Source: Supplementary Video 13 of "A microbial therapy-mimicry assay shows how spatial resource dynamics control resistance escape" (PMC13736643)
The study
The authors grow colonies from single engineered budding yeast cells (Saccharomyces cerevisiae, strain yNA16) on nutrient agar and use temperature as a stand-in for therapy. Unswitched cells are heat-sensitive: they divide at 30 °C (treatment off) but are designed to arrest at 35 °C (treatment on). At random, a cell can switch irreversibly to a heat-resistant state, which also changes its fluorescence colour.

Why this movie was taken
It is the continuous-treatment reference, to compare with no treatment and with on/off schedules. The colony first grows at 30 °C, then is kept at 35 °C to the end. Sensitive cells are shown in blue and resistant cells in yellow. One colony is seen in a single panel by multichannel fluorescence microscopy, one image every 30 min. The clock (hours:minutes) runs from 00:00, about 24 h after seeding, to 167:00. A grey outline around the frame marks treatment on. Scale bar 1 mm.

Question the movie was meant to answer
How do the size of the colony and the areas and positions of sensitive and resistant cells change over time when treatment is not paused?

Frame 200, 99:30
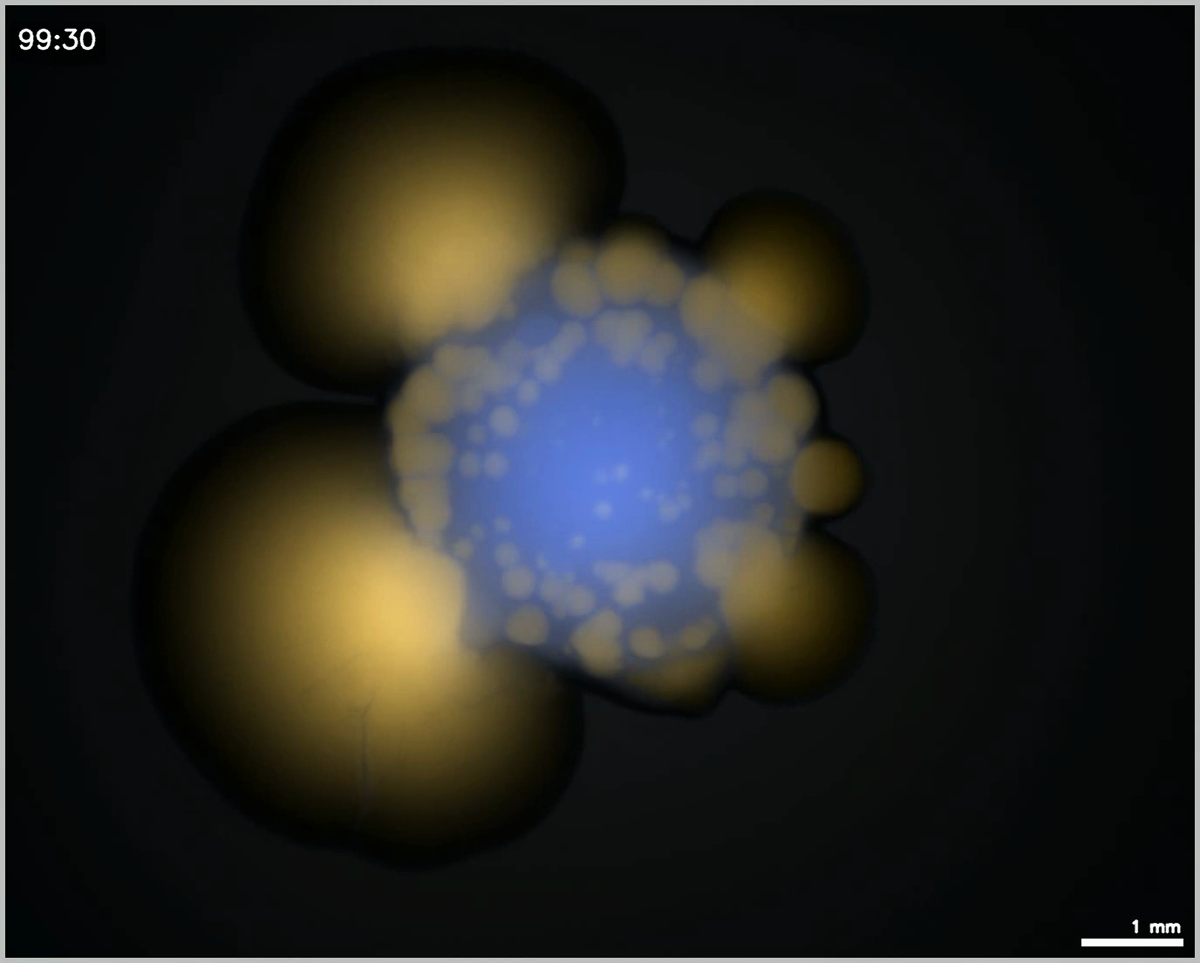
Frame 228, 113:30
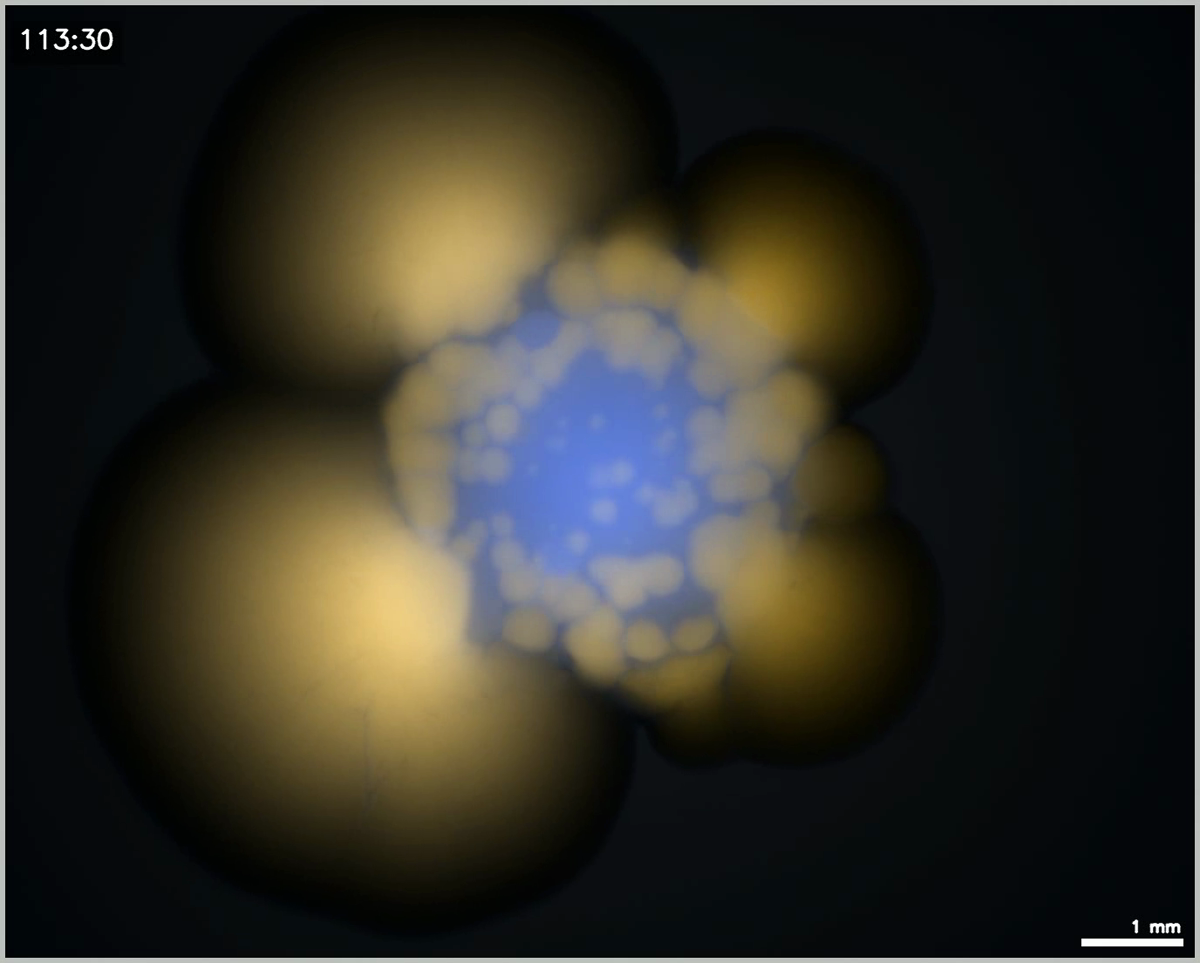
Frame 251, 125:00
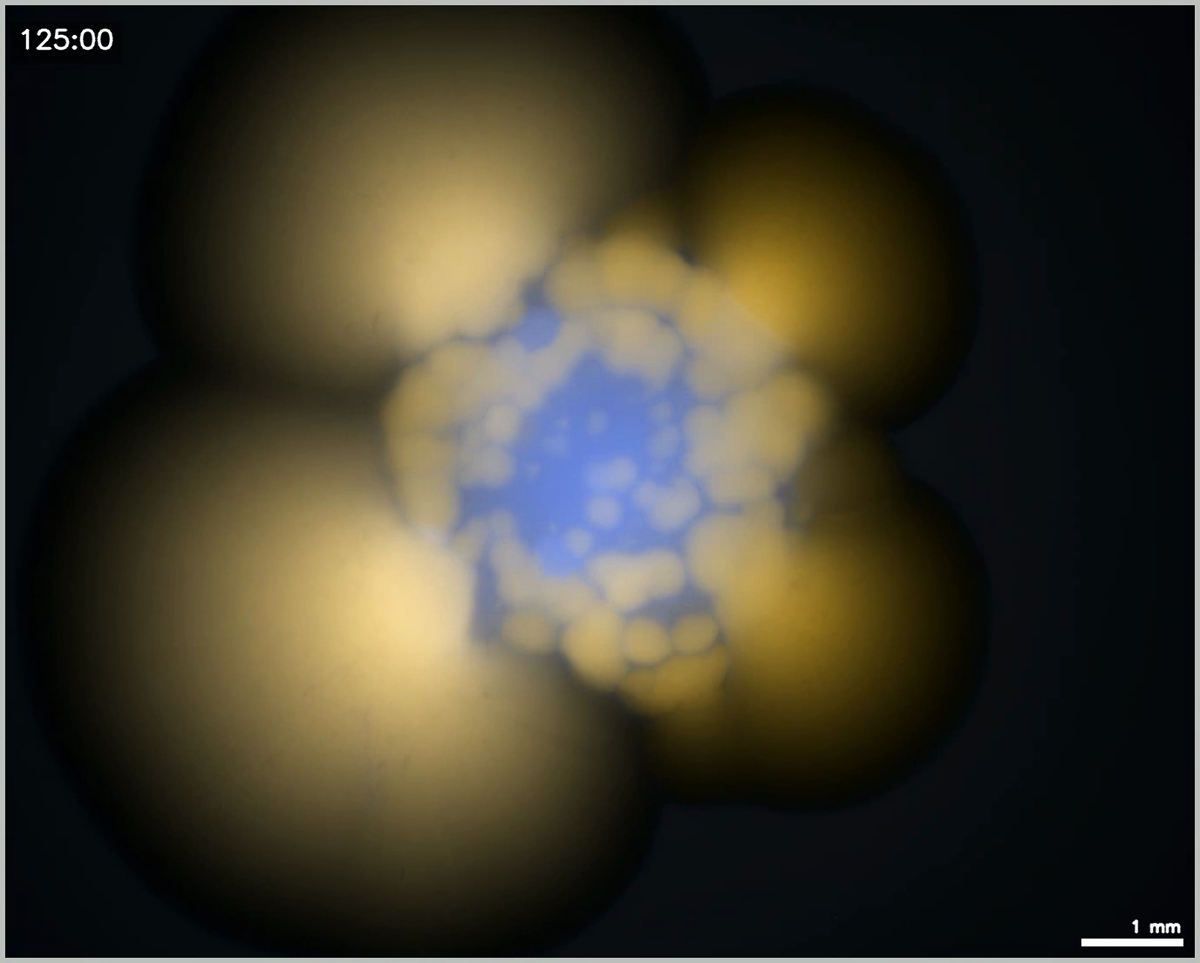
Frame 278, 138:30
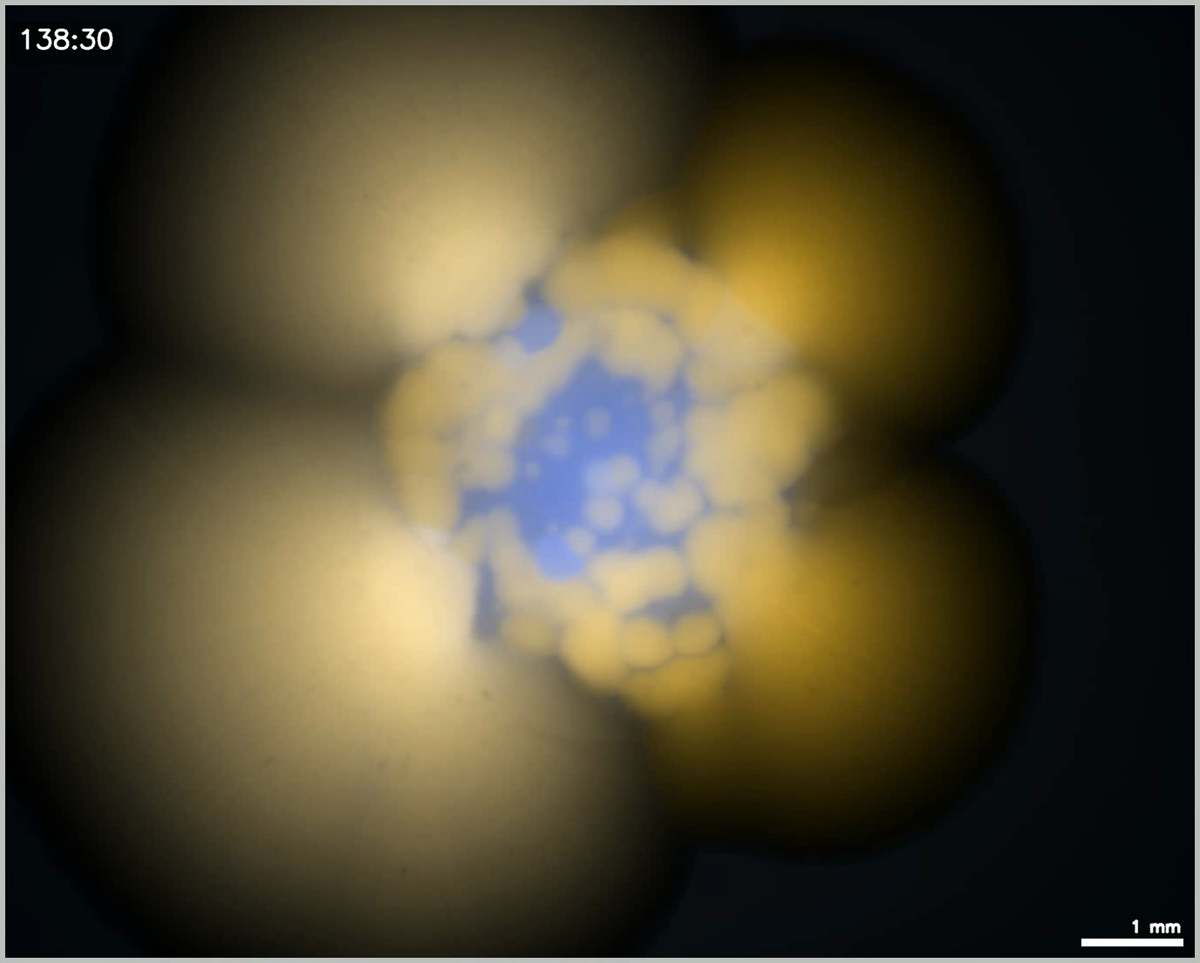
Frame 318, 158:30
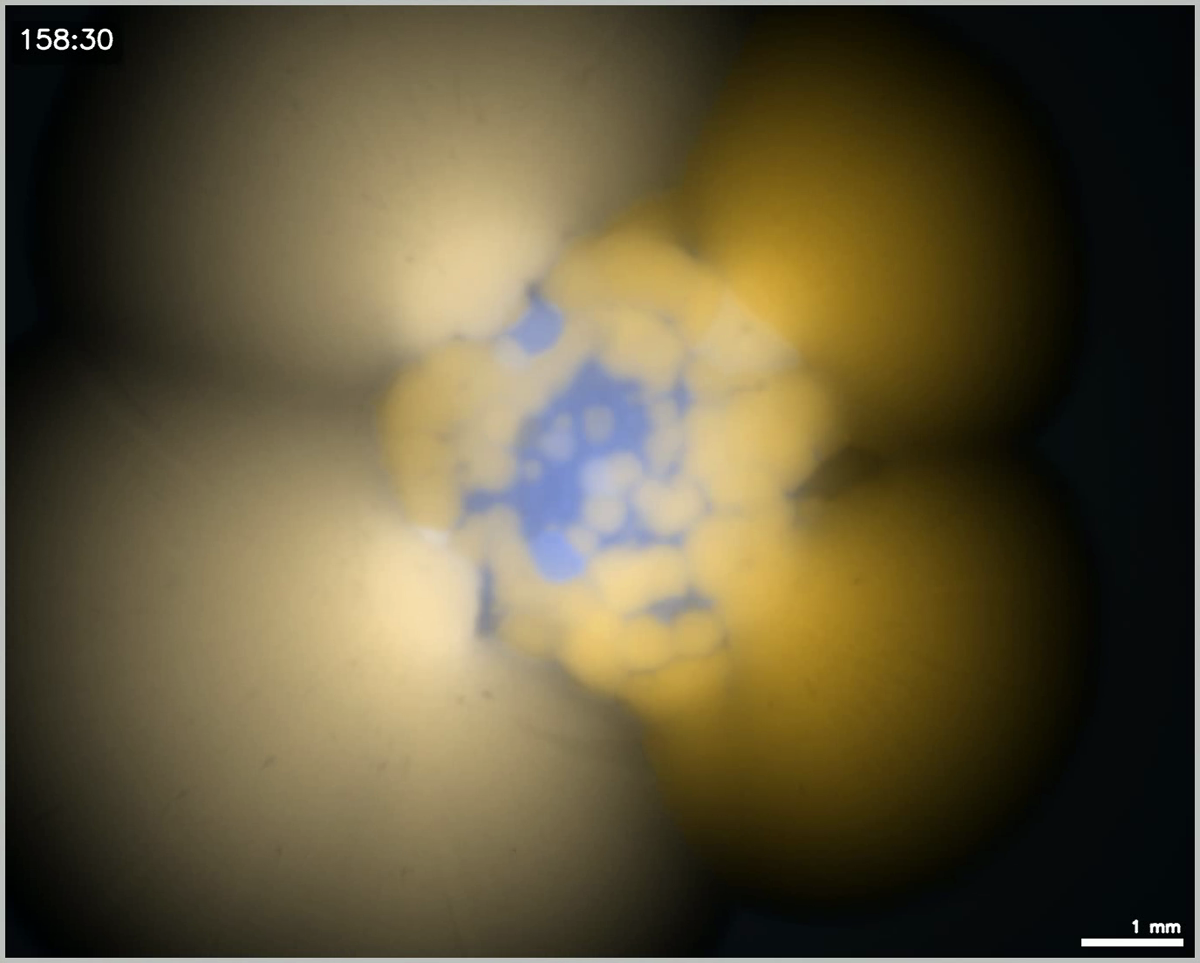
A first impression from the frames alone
Sharply bounded patches with strong sensitive-cell signal may be sensitive-marked cells that escaped arrest. Seen: the patches become distinct between about 99:30 and 113:30 and keep crisp edges to the end, while sensitive signal around them is covered or dulled. The one at the core margin becomes brighter than the core itself. Arrested cells alone should give a smooth field, not a bounded patch that gains contrast. Inference: they could be clones that regained division without switching the marker (suppressor, reversion or incomplete switch), dead cells with altered fluorescence, or thick sensitive regions framed by resistant clones. They do not clearly widen, so escape is a low-confidence reading.

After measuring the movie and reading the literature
Blue "sensitive" yeast patch grows during heat treatment
In one yeast colony, one patch (clearly) and a second (less clearly) that keep the colour of heat-sensitive cells brighten and spread during continuous heat, as if some cells had become heat-resistant without changing colour.

What cannot be shown comes first. A movie cannot prove that these cells divide or why, the test for neighbours being pushed aside was uninformative, and the pattern did not repeat in the second continuous-treatment colony (0 of 33 foci were both growing and GFP-poor).

In this assay blue should mean "heat-sensitive and arrested" at 35 °C, and yellow "switched and heat-resistant". Seen: after separating the two display colours, blue at the core-margin patch (P1) rises from 200 to 240 while the core centre falls from 242 to 218; at the patch beside the upper-left lobe (P2) it rises from 140 to 207. Points beside them stay flat, and neither patch is GFP-bright. So they are not merely outlined by advancing clones. The first reader thought they do not clearly widen. P1 does, at each of four thresholds, for example 801 to 2056 px between frames 205 and 333. A blind scan found 22 blue-gain foci in this colony; 2 were compact and grew steadily, and these were P1 and P2.

Brightening alone is weak evidence. In the second colony, blue islands trapped between resistant clones brighten too (99 to 179), and the old rim brightens. Piling up, or enlargement of arrested cells as nutrients return, can do this. But those islands lose area where P1 gains it, and P1 has edges against open blue tissue with no yellow clone at the border. P1 spreads at 2.4-2.9 µm/h, inside the range of eight confined yellow clones in the same colony (median 2.65).

P2 is weaker: its rate is 0.3-1.25 µm/h depending on threshold, and it was already slightly bright before the event.

Inferred: P1 is probably (0.6) a clone that regained growth at 35 °C while keeping the sensitive marker; for both patches I give 0.4. The strain blocks CDC26 with an insert separate from the red cassette and from the extra GFP cassette, so restoring or bypassing CDC26 alone would give a blue resistant clone. Imperfect coupling of the two recombinases could also explain lobes carrying both colours, but this is untested.

The source text, supplement and reviews, as searched, do not mention such clones; the viewed supplementary plots show only areas and fractions, and the main figures were unavailable. Suppression of temperature-sensitive growth is familiar, so this is a new case of a known kind, in one colony. Deciding test: pick P1, regrow it at 35 °C, and sequence CDC26 and both cassettes.

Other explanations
1. Sensitive tissue squeezed and thickened, or arrested cells enlarging and making more RFP as nutrients return; about 0.25 for P1, about 0.4 for P2. FOR: two enclosed islands in MOESM5 rise 99->179 and 146->190 while a nearby point stays 115->125; the old rim rises. AGAINST: at thresholds 0.4-0.7, frames 205->333, both islands lose area (one rebounds slightly late), while P1 gains.
2. Only outlined by encroaching clones, or display scaling; about 0.03. AGAINST: the patch rises while adjacent points stay flat in the same frames.
3. Dead or autofluorescent cells; about 0.05. A fixed dead area would not expand; spreading of altered fluorescence is not excluded.
4. RFP-brighter sensitive subclone; about 0.07 for P1, higher for P2. FOR: P2 above its ring before the event; blue-bright rim streaks in MOESM17. AGAINST: P1 starts at its ring median and expands from a small focus.

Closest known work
Nearest opened: PMC13736643 (source). Same strain and treatment; yellow resistant clones are released in the bulk. Left as new: a GFP-poor, blue patch that expands like them.
PMC9789051 (opened by keyword): predecessor RFP-to-CFP switch with drug resistance in yeast colonies and resistant growth domes; no marker-retaining escape in the passages read.
PMC1847674 (opened by keyword): cdc26-deletion yeast grows at 25 °C, not 37 °C, and a Cdc26 orthologue restores growth; so restored Cdc26 function alone could suffice. No colonies or spontaneous suppressors.
Not opened, abstracts only: PMC4319823 and PMC5844291 (spontaneous suppressors/revertants of temperature-sensitive fission yeast: the general kind is known); PMC5059437 (mutant clones in expanding colonies).

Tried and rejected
- Pushing of neighbouring yellow clones: uninformative (P1 0.03 px, n = 6 tracks; P2 -0.23 px, n = 3; grid SD 1.9 px).
- Area on raw blue merged with the core; replaced by blue gained since frame 165.
- My first report's P2 growth figure (774->1821 px) is threshold-dependent; confidence in P2 lowered.
- First yellow-clone rate used two hand-picked clones; replaced by all 8 measurable ones. MOESM5 gave only 3 (median 1.58 um/h).
- Pale core spot (602,475): blue does not rise.
- Searches for R-recombinase leak and marker uncoupling found nothing relevant.

